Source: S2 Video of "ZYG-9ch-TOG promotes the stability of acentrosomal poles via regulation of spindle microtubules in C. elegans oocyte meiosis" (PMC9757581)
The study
Oocyte spindles have no centrosomes. The authors ask whether ZYG-9, the worm member of the XMAP215/ch-TOG family of microtubule regulators, has a role in spindles that have already formed. They tag the endogenous protein with an auxin-inducible degron plus GFP, in worms expressing the TIR1 ubiquitin ligase in the germline, so that adding auxin targets ZYG-9 for degradation.

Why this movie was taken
It is the auxin-treated case; a separate movie shows an oocyte in control medium. The oocyte was arrested in Metaphase I by emb-30(RNAi), dissected into Meiosis Medium containing 100 µM auxin and filmed at once. Two greyscale panels show the same spindle: left, mCherry::tubulin (microtubules); right, degron::GFP::ZYG-9. Spinning disk confocal, maximum intensity projections of z-stacks at 1 µm steps. The printed clock (min:sec) runs from 00:00 to 23:30 over 48 frames, about 30 s apart. Scale bar 5 µm.

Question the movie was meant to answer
After auxin is added, what happens over time to the ZYG-9 signal and to the shape and organisation of the already formed spindle, including its poles, if anything?

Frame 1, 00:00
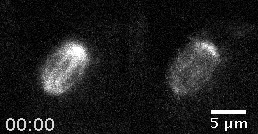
The oocyte holds a bipolar Metaphase I spindle built without centrosomes: motors and microtubule-associated proteins bundle short microtubules around the chromosomes and gather their ends into two poles. Depleting the APC/C subunit EMB-30 blocks anaphase onset, so later changes should not be normal meiotic progression. XMAP215-family proteins are known from other work to speed tubulin addition at microtubule plus ends, and ZYG-9 concentrates at oocyte spindle poles and associates diffusely with spindle microtubules [PMC9851561]. Auxin lets TIR1 mark the degron-tagged protein for the proteasome, testing whether a finished spindle still needs ZYG-9 to stay organised.

At this first time point the spindle is intact, roughly 8 µm long and just under 5 µm wide, with its two tubulin-dense ends about 5.5 µm apart. Tubulin is densest at one pole and more moderate at the other, with bundles running between them; the dimmer lanes in the middle are probably where unlabelled chromosomes exclude microtubules. ZYG-9 is still present, as a bright cap on the same strong pole, with about half that signal along the whole spindle and only a small patch standing out at the opposite pole. The poles may differ in microtubule density, or a tilted spindle may make one look brighter. Auxin has only just been added, so this is effectively the starting state, although some ZYG-9 could already have been lost before filming.

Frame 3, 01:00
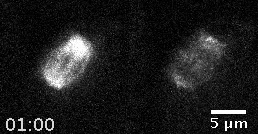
ZYG-9 is starting to drop at the stronger pole while the microtubule scaffold beneath it holds. The bright, narrow ZYG-9 cap there has dimmed and become more diffuse over the minute, yet tubulin at that pole is at least as dense as before, so the loss is not simply a loss of microtubules for ZYG-9 to bind. Auxin-driven degradation is the likely cause, although bleaching or a slight rotation of the spindle could contribute. The weaker pole keeps its ZYG-9 patch, so depletion is still partial.

The spindle remains bipolar and about the same length, with bundles linking the two poles and dimmer lanes between them. Tubulin looks somewhat denser at both poles, but one minute is too short to call this a response. The structure therefore tolerates the first decline in ZYG-9 without visible disorganisation.

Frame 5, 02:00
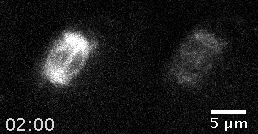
ZYG-9 is being lost from the whole spindle, fastest from the pole that held most of it, while the microtubules remain. Averaged over the spindle, ZYG-9 is down to about 60% of its starting level; the stronger pole has lost half of its cap and keeps a dim, broad band, and the patch at the weaker pole has dimmed but is still visible. Because the strong cap has faded more than the signal along the spindle, uniform bleaching alone does not easily explain the change. Auxin-driven degradation is the likelier cause, probably helped by exchange of pole-bound ZYG-9 with a shrinking cytoplasmic pool; a spindle filmed in control medium keeps its ZYG-9 over the same period.

The spindle is still bipolar and about 8 µm long. Tubulin stays dense at both poles, and a bundle between the dimmer, probably chromosome-filled lanes is easier to see. The body of the spindle has thickened from about 4.5 to 5.2 µm and gained some tubulin between the poles, which could be bundles spreading apart or microtubules being added, but a slight rotation would look the same. So far, ZYG-9 is falling faster than spindle organisation is changing.

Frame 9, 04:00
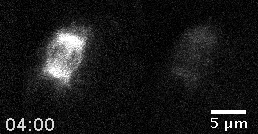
The spindle is starting to shorten and its ends to flatten, while well over a third of its ZYG-9 remains. The two tubulin-dense ends, about 5.6 µm apart up to 01:30, are about 4.9 µm apart by 04:00. At the weaker pole, tubulin changes from a rounded patch into a flat band by 02:30 and stays that way; the stronger pole is still a compact mass at 03:00, then flattens into a similar band by 03:30 to 04:00. The bands are only slightly wider than the poles were, and arrested spindles with ZYG-9 can also have broad, blunt ends, so flattening alone is weak evidence of loosening. Faint tubulin now extends beyond both bands, perhaps microtubules no longer held tightly there. The spindle also turns slightly, which could account for part of the shortening.

ZYG-9 has faded to a dim signal along the spindle, still a little stronger at both ends, consistent with continued degradation rather than bleaching alone. The poles stay rich in tubulin and the spindle bipolar, so the early effect is probably on how microtubules are arranged rather than on their overall abundance. The central bundle is less distinct, though single bundles are hard to follow here.

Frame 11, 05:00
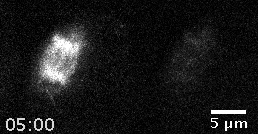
The spindle is shortening from the inside: its dense ends are moving toward the chromosomes and leaving fainter microtubules outside them. The two bands are about 4.4 µm apart, compared with 4.9 µm a minute ago and 5.6 µm at the start, yet the faint outer limit of tubulin has not drawn in. By 05:00 a thin, faint process reaches a few micrometres beyond the weaker pole while haze lies outside the stronger one. The process is probably a microtubule or small bundle no longer gathered into the pole, although a single frame cannot show whether it grew out or was released. The outer microtubules could be ones that slid out or were lost from the poles, or new growth there.

ZYG-9 is down to about a quarter of its starting level, with only a slight excess left near the stronger pole, so most of the protein has gone as the ends come together. Tubulin is still dense at both ends and the spindle is bipolar, so microtubules do not vanish along with ZYG-9. The dim central lanes are less distinct, which fits bundles being rearranged between the approaching ends; tilt in projection could add to the shortening, but it would not easily keep the outer haze so extended.

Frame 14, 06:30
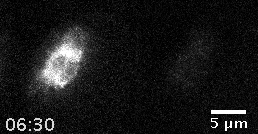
The spindle has shortened further while the microtubules left outside its dense ends become more extensive. The ends are now about 3.9 µm apart, roughly 70% of the starting distance, with diffuse tubulin reaching about 2 to 3 µm beyond the stronger one by 06:00 to 06:30 and a fainter haze beyond the other. This supports progressive loosening, perhaps with short or poorly focused microtubules accumulating outside the poles. The thin process beyond the weaker pole is gone by 05:30, so it was short-lived or moved away. Small tubulin specks appear several micrometres from the spindle at 05:30, separate from it.

By 06:30 tubulin also runs strongly along one flank, joining the two bands into a rim around two dim, rounded areas, probably chromosomes, with a bundle between them. The fading of the central lanes at 05:00 was therefore not a lasting loss of internal organisation; a slight rotation could explain both views. ZYG-9 is down to about a fifth of its starting level and no longer clearly enriched at the poles. Microtubules are thus still abundant and bundled around the chromosomes, while the length of the spindle and the hold on its ends appear more sensitive.

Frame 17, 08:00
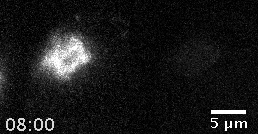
The spindle looks compact and boxy as it turns, with neither end distinct as a focused pole. At 07:00 it is still elongated, with a dense mass at the stronger pole and a band at the weaker one. By 07:30 these face each other as broad, nearly parallel bands about 3.4 µm apart, and by 08:00 the stronger pole's mass has thinned to about the density of the other, leaving a roughly square outline with tubulin around a mottled, dimmer interior.

Much of this change is probably the view: the spindle turns markedly, and a control spindle that keeps its ZYG-9 also looks short and square while turned toward end-on. The dense ends had already drawn together by 06:30, before this turn, so the shortening itself is not only tilt. If bundles are less firmly gathered at the poles, some may also have splayed and settled around the chromosomes, but these frames cannot separate that from rotation. Haze still surrounds the spindle but no longer extends clearly from one pole by 08:00. ZYG-9 is only a diffuse trace, about 15% of the start, without pole enrichment, while microtubules remain abundant, so there is no sign of wholesale depolymerisation.

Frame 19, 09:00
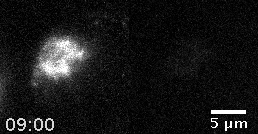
The spindle is still turning, and its microtubules now appear as two uneven clumps rather than a square. At 08:30 the outline is still squarish, with tubulin filling much of the dim interior and densest along one band. By 09:00 a broad, blocky mass faces a more irregular one with a pointed corner. The flank that joined the two bands now has a notch, while moderate tubulin still links them on the opposite flank. The masses are probably the two former poles, broad and close together. Bundles spanning the spindle may have shifted or come apart on the notched side, but the apparent axis swings so far within a minute that a changed view could produce most of the gap.

Faint tubulin trails a few micrometres beyond the blocky mass, consistent with microtubules poorly held at that end. Specks of tubulin also lie a few micrometres from the spindle at 08:30, on the side where specks first appeared at 05:30. ZYG-9 remains a barely detectable haze without pole enrichment. Tubulin is still abundant, so what changes is its arrangement or our view of it, with one minute too short to show whether the split will last.

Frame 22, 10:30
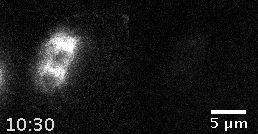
The spindle has not split in two: microtubules still bridge its dense ends, but those ends keep changing shape. The notch at 09:00 did not last. By 09:30 a fainter tubulin rim closes that flank around a dim pocket, and at 10:00 two broad bands face each other across a mottled interior. Either bundles re-formed there or, more simply, the turning spindle brought existing ones into view.

By 10:30 the spindle looks narrower and longer. The formerly irregular mass has become a compact, very dense block, while the opposite one is a thinner band, with a dark, probably chromosome-filled gap between them. The diffuse tubulin outside that band now forms a dim-centred lobe reaching about 2 to 3 µm outward. This may be splayed bundles, perhaps around a displaced chromosome, which is unlabelled here. Microtubules therefore now extend well past one dense end, consistent with poor pole focusing, though rotation accounts for some of the new outline. ZYG-9 stays barely detectable, with no recovery at either end.

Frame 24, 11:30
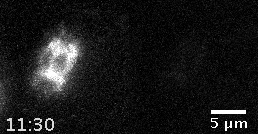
One end of the spindle is fragmenting into separate bundles, as expected if microtubules are no longer gathered into a single pole. The compact block at 10:30 spreads by 11:00 into a broad band of lower density, and by 11:30 tubulin there is concentrated in two clumps with a cleft between them. One clump continues along a flank toward the opposite end, enclosing a dim, probably chromosome-filled pocket. A faint wisp also reaches beyond the cleft, perhaps poorly held microtubules. A single frame cannot show whether the split will last, and rotation could expose a gap already present.

The opposite band has sharpened into a dense oblique bar, so density is shifting between the ends rather than falling steadily at both. The lobe outside it has lost its clear rim but leaves haze and a short tail, weakening the idea of a displaced chromosome there. ZYG-9 remains near background, while microtubules still bridge the structure.

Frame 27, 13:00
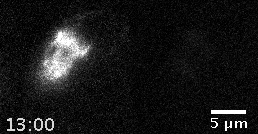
The end that was fragmenting is now pushing a bundle out sideways, so the spindle has three dense corners rather than two poles. The cleft at 11:30 did not last: by 12:00 tubulin arches across it, but the flank clump becomes a dense corner that persists through 12:30 and juts out as a spur by 13:00. Without firm pole focusing, bundles there have probably splayed into a separate small focus, although rotation may exaggerate the angle.

The opposite bar loses its tail and broadens into a rounded mass by 12:30. Microtubules still link the ends around dim, probably chromosome-filled pockets.

A short wisp lies beyond the spurred end at 12:00. At 12:30 a faint curved fibre is visible clear of the spindle, and at 13:00 it arcs over a length of roughly 5 to 6 µm with its near end close to the spindle. It follows nearly the same curve along which separate tubulin specks appeared from 05:30 onward, so it is more likely microtubules along the oocyte cortex than a bundle escaping from a pole. ZYG-9 stays near background, so this reshaping continues with little ZYG-9 left and no clear loss of overall tubulin.

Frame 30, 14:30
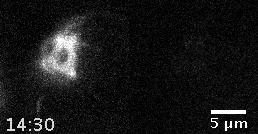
The microtubules are now arranged more as a cage around the chromosomes than as a spindle with two poles. The spur does not develop into a stable extra pole: at 13:30 it is still a dense corner, but by 14:00 it has merged into an oblique bar, either because its bundles were drawn back or because the spindle turned. The opposite rounded mass breaks into clumps at 13:30, becomes diffuse, and by 14:30 has opened into a thinner rim with two corners. Tubulin then forms a rough triangle around a dim, probably chromosome-filled pocket, with a fainter pocket alongside. Bundles near chromosomes therefore persist while their outer ends gather into changing, unequal foci; rotation could account for part of this new view.

Haze beyond the dense bar grows by 14:00 and trails several micrometres outward at 14:30, again suggesting poorly held microtubules. A separate faint fibre several micrometres from the opposite side makes a cytoplasmic or cortical origin for the 13:00 arc more plausible. ZYG-9 stays near background.

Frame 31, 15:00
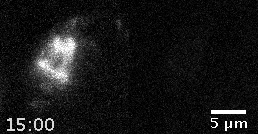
The microtubules are back in two dense, broad ends, so the closed cage at 14:30 was at least partly a passing arrangement or view, not a lasting replacement of the spindle axis. The thin rim has condensed into a straight oblique bar, brightest at its two tips, while the opposite bar is now a dense mass with two lobes. The flank that joined them most strongly has faded to moderate tubulin, and the probably chromosome-filled pocket is less distinct. Bundles may have slid toward the ends, but 30 s of rotation could also produce this. Either way, neither end tapers to a point, which fits microtubules that still bundle but are not drawn into single foci.

Haze persists outside both ends. The separate fibre is no longer distinct, and a faint speck lies several micrometres away on another side, favouring transient cytoplasmic or cortical microtubules. ZYG-9 shows no recovery.

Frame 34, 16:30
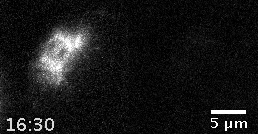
Both ends of the spindle are dividing into separate bundles, and at one of them the division holds for the whole 90 s. The former two-lobed mass keeps its lobes throughout: the cleft between them deepens by 16:00, and at 16:30 one lobe juts outward. Persistence over several frames makes a passing view less likely and favours bundles that converge on separate small foci for at least this long, although the spindle is still turning.

The opposite bar thickens and loses its straight edge. By 16:00 it has a dense corner and a dimmer lobe projecting outward, still present at 16:30 as a loose tail, probably microtubules only weakly held to that end. Between the ends, tubulin closes a clear ring around a dim, probably chromosome-filled pocket at 15:30, which becomes smaller and mottled by 16:30. The cage at 14:30 is therefore a recurring arrangement, with bundles near chromosomes outlasting organised poles. The dense ends remain about 4 µm apart, so the shortening that accompanied ZYG-9 loss has not reversed.

The distant specks come and go. ZYG-9 shows at most a very faint haze, with no real recovery.

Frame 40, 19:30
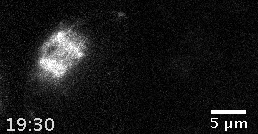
The spindle is now a short, rounded cage with broad ends, and microtubules at one end are held at two separate corners. The two lobes seen at 16:30 merge into one mass by 17:00, either regathered or turned out of view. Tubulin then spreads through the structure at 17:30, and the loose tail at the opposite end shrinks to haze by 18:00, either drawn in or turned away. From 17:30 to 19:30 microtubules enclose a persistent dim pocket, probably a chromosome.

By 19:30 a dense bar faces a weaker band whose two bright corners lie about 4 µm apart. Both corners can be followed for about two minutes despite the turning, favouring bundles gathered at small local foci rather than one pole. Bundling thus persists while poles stay unfocused.

A tubulin speck about 6 µm away persists from 18:30. It sits close to the curve traced by the 13:00 arc and the earlier specks, so it is probably a small cortical microtubule cluster. ZYG-9 does not recover.

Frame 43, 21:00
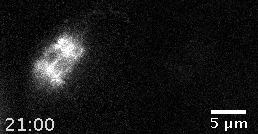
The microtubules have drawn out of the rounded cage into a slightly longer structure with two broad ends, so the cage was again a temporary arrangement or view. At the end that had two corners, tubulin concentrates into a dense mass between them by 20:00; one corner remains as a shoulder and the other is no longer distinct, so small foci form and merge over a few minutes. Over the same 30 s the opposite bar loosens into dimmer clumps, which become an irregular band with a protruding tip by 21:00. Bundles are probably being regrouped by motors and crosslinkers still acting without firm pole focusing, although rotation could exaggerate the exchange in density. Although the outline is longer, the dense ends are still only about 4 µm apart, so the spindle has not regained its starting length.

By 21:00 a bundle runs between two dim, probably chromosome-filled pockets, showing that bundling near chromosomes still outlasts pole shape. The distant speck fades after 20:00, and a faint arc of tubulin is seen at 20:30 and 21:00 on nearly the same curve, probably cortical microtubules. ZYG-9 does not recover.

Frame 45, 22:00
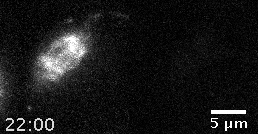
The microtubules keep the elongated, two-ended form seen at 21:00, but neither end refocuses into a compact pole. The denser end changes from an irregular mass into a thick band across the spindle by 22:00. The opposite end forms an oblique bar at 21:30, then spreads into a broader band with a dimmer lobe and haze outside it. Motors and crosslinkers are probably still aligning bundles along a common axis without gathering their ends tightly.

The bundle between the two pockets is lost from view by 21:30. One dim, probably chromosome-filled pocket persists but becomes smaller and less distinct, while moderate tubulin covers the region of the other; continued turning could explain this.

The faint arc beyond the denser end stays in nearly the same place and is clearer at 22:00 as two short segments about 3 to 8 µm away. This persistence while the spindle shifts favours cortical or cytoplasmic microtubules over a bundle attached to the spindle. ZYG-9 does not recover.

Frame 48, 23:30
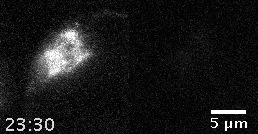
The end that was a thick band is splitting into two foci again, so the movie closes with a spindle whose microtubules still bundle but are not held in two poles. The band is intact at 22:30. By 23:00 its tubulin has gathered into a dense mass at one corner and a small bright spot at the other, and by 23:30 the second corner juts out as a spur about 4 µm from the first. Bundles there have probably splayed apart, although rotation could exaggerate the gap. The opposite end stays a broad, dense band, with haze trailing a few micrometres outward.

The faint arc stays in place while the spindle changes, further supporting a cortical origin. ZYG-9 remains near background.

Overall, ZYG-9 falls to about a quarter by 5 minutes and to near background by about 10. As it falls, the dense ends draw together from about 5.6 to 3.9 µm between 01:30 and 06:00 and stay near that distance, leaving microtubules outside them; the ends then repeatedly split, merge and never stably refocus, while abundant microtubules keep rearranging. A spindle in control medium keeps its ZYG-9 and, after turning end-on, shows two well-separated poles again, so dissection and imaging alone do not easily explain these changes.

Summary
The acentrosomal Metaphase I spindle depends on motors and microtubule-associated proteins to bundle microtubules around chromosomes and gather their ends into two poles. At 00:00 it is bipolar and about 8 µm long, with ZYG-9 capping one pole and about half as strong along the rest. The strong cap is halved by 02:00; spindle ZYG-9 is about a quarter of its start by 05:00, near background by about 10:00, and does not recover, as expected if TIR1 sends it for degradation. As it falls, the spindle thickens slightly, its ends flatten, and the dense ends draw together from about 5.6 µm (01:30) to 4.4 µm (05:00) and 3.9 µm (06:00), leaving faint microtubules outside them. They stay roughly 3 to 4 µm apart to the end. A boxy look at 08:00 to 09:00 is probably largely the spindle turning. Thereafter it alternates between two broad ends and a cage around dim, probably chromosome-filled pockets, while its ends split into foci (11:30, 16:30, 23:30) and re-merge. Microtubules remain abundant and bundled throughout.

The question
The movie answers most of it for one oocyte. ZYG-9 drops quickly, fastest from the strong pole, with no clear pole enrichment after about 06:30. The formed spindle shortens during this loss (01:30 to 06:00), then cannot keep two compact poles: an end is fragmented at 11:30 and 16:30 and still has a spur at 23:30. Microtubules are reorganised, not lost, so the spindle neither collapses completely nor settles into a stable multipolar form. In the control movie, ZYG-9 stays near its starting level for about 12 minutes and is still roughly three quarters of it at 16:00; that spindle also turns end-on and looks short and square, then returns with two separate poles about 6 µm apart. Turning therefore explains some views here, but not the lasting shortening or repeated splitting. A second auxin-treated spindle shortens, sheds microtubules outside its ends and becomes irregular, and ASPM-1-marked poles break up after auxin but stay apart without it. Auxin alone did not change spindle length in a strain without the degron-tagged target [PMC8963883]. A need for ZYG-9 in maintaining poles is thus well supported, and fits pole splitting after temperature-sensitive loss of ZYG-9 at metaphase [PMC9851561]. How ZYG-9 does this is not shown.

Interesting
1. Projected tubulin signal rises by roughly a fifth over the first 3 minutes and then stays above its start, while it does not rise in the control. ZYG-9's relatives promote polymerisation, but in worm oocytes ZYG-9 knockdown raises spindle and cortical microtubule levels [PMC9851561], so ZYG-9 may limit microtubules here. Abundance is sure; the increase is less so, because a turning spindle is seen in projection. Test: measure summed tubulin intensity in 3D and tubulin FRAP, with and without auxin.

2. The dense ends move inward while a haze remains outside, and small foci about 4 µm apart then form, merge and split. Acute dynein loss also splays poles but lengthens the spindle [PMC8963883], so losing ZYG-9 probably does more than mimic loss of dynein; inward forces may win, or the microtubules that keep poles apart may weaken. The shortening is fairly sure; individual fusions are uncertain because of turning. Test: track ASPM-1 foci and labelled chromosomes in faster 3D movies, and co-deplete dynein.

3. Tubulin specks and a faint arc, from 05:30 to 23:30, lie along nearly the same curve as the spindle shifts, and tubulin fibres line the oocyte edge in the second auxin movie. They are probably cortical microtubules, in keeping with the raised cortical levels after ZYG-9 knockdown. The stable position is fairly sure; an increase caused by ZYG-9 loss is a guess. Test: label the plasma membrane and count such fibres over time with and without auxin.

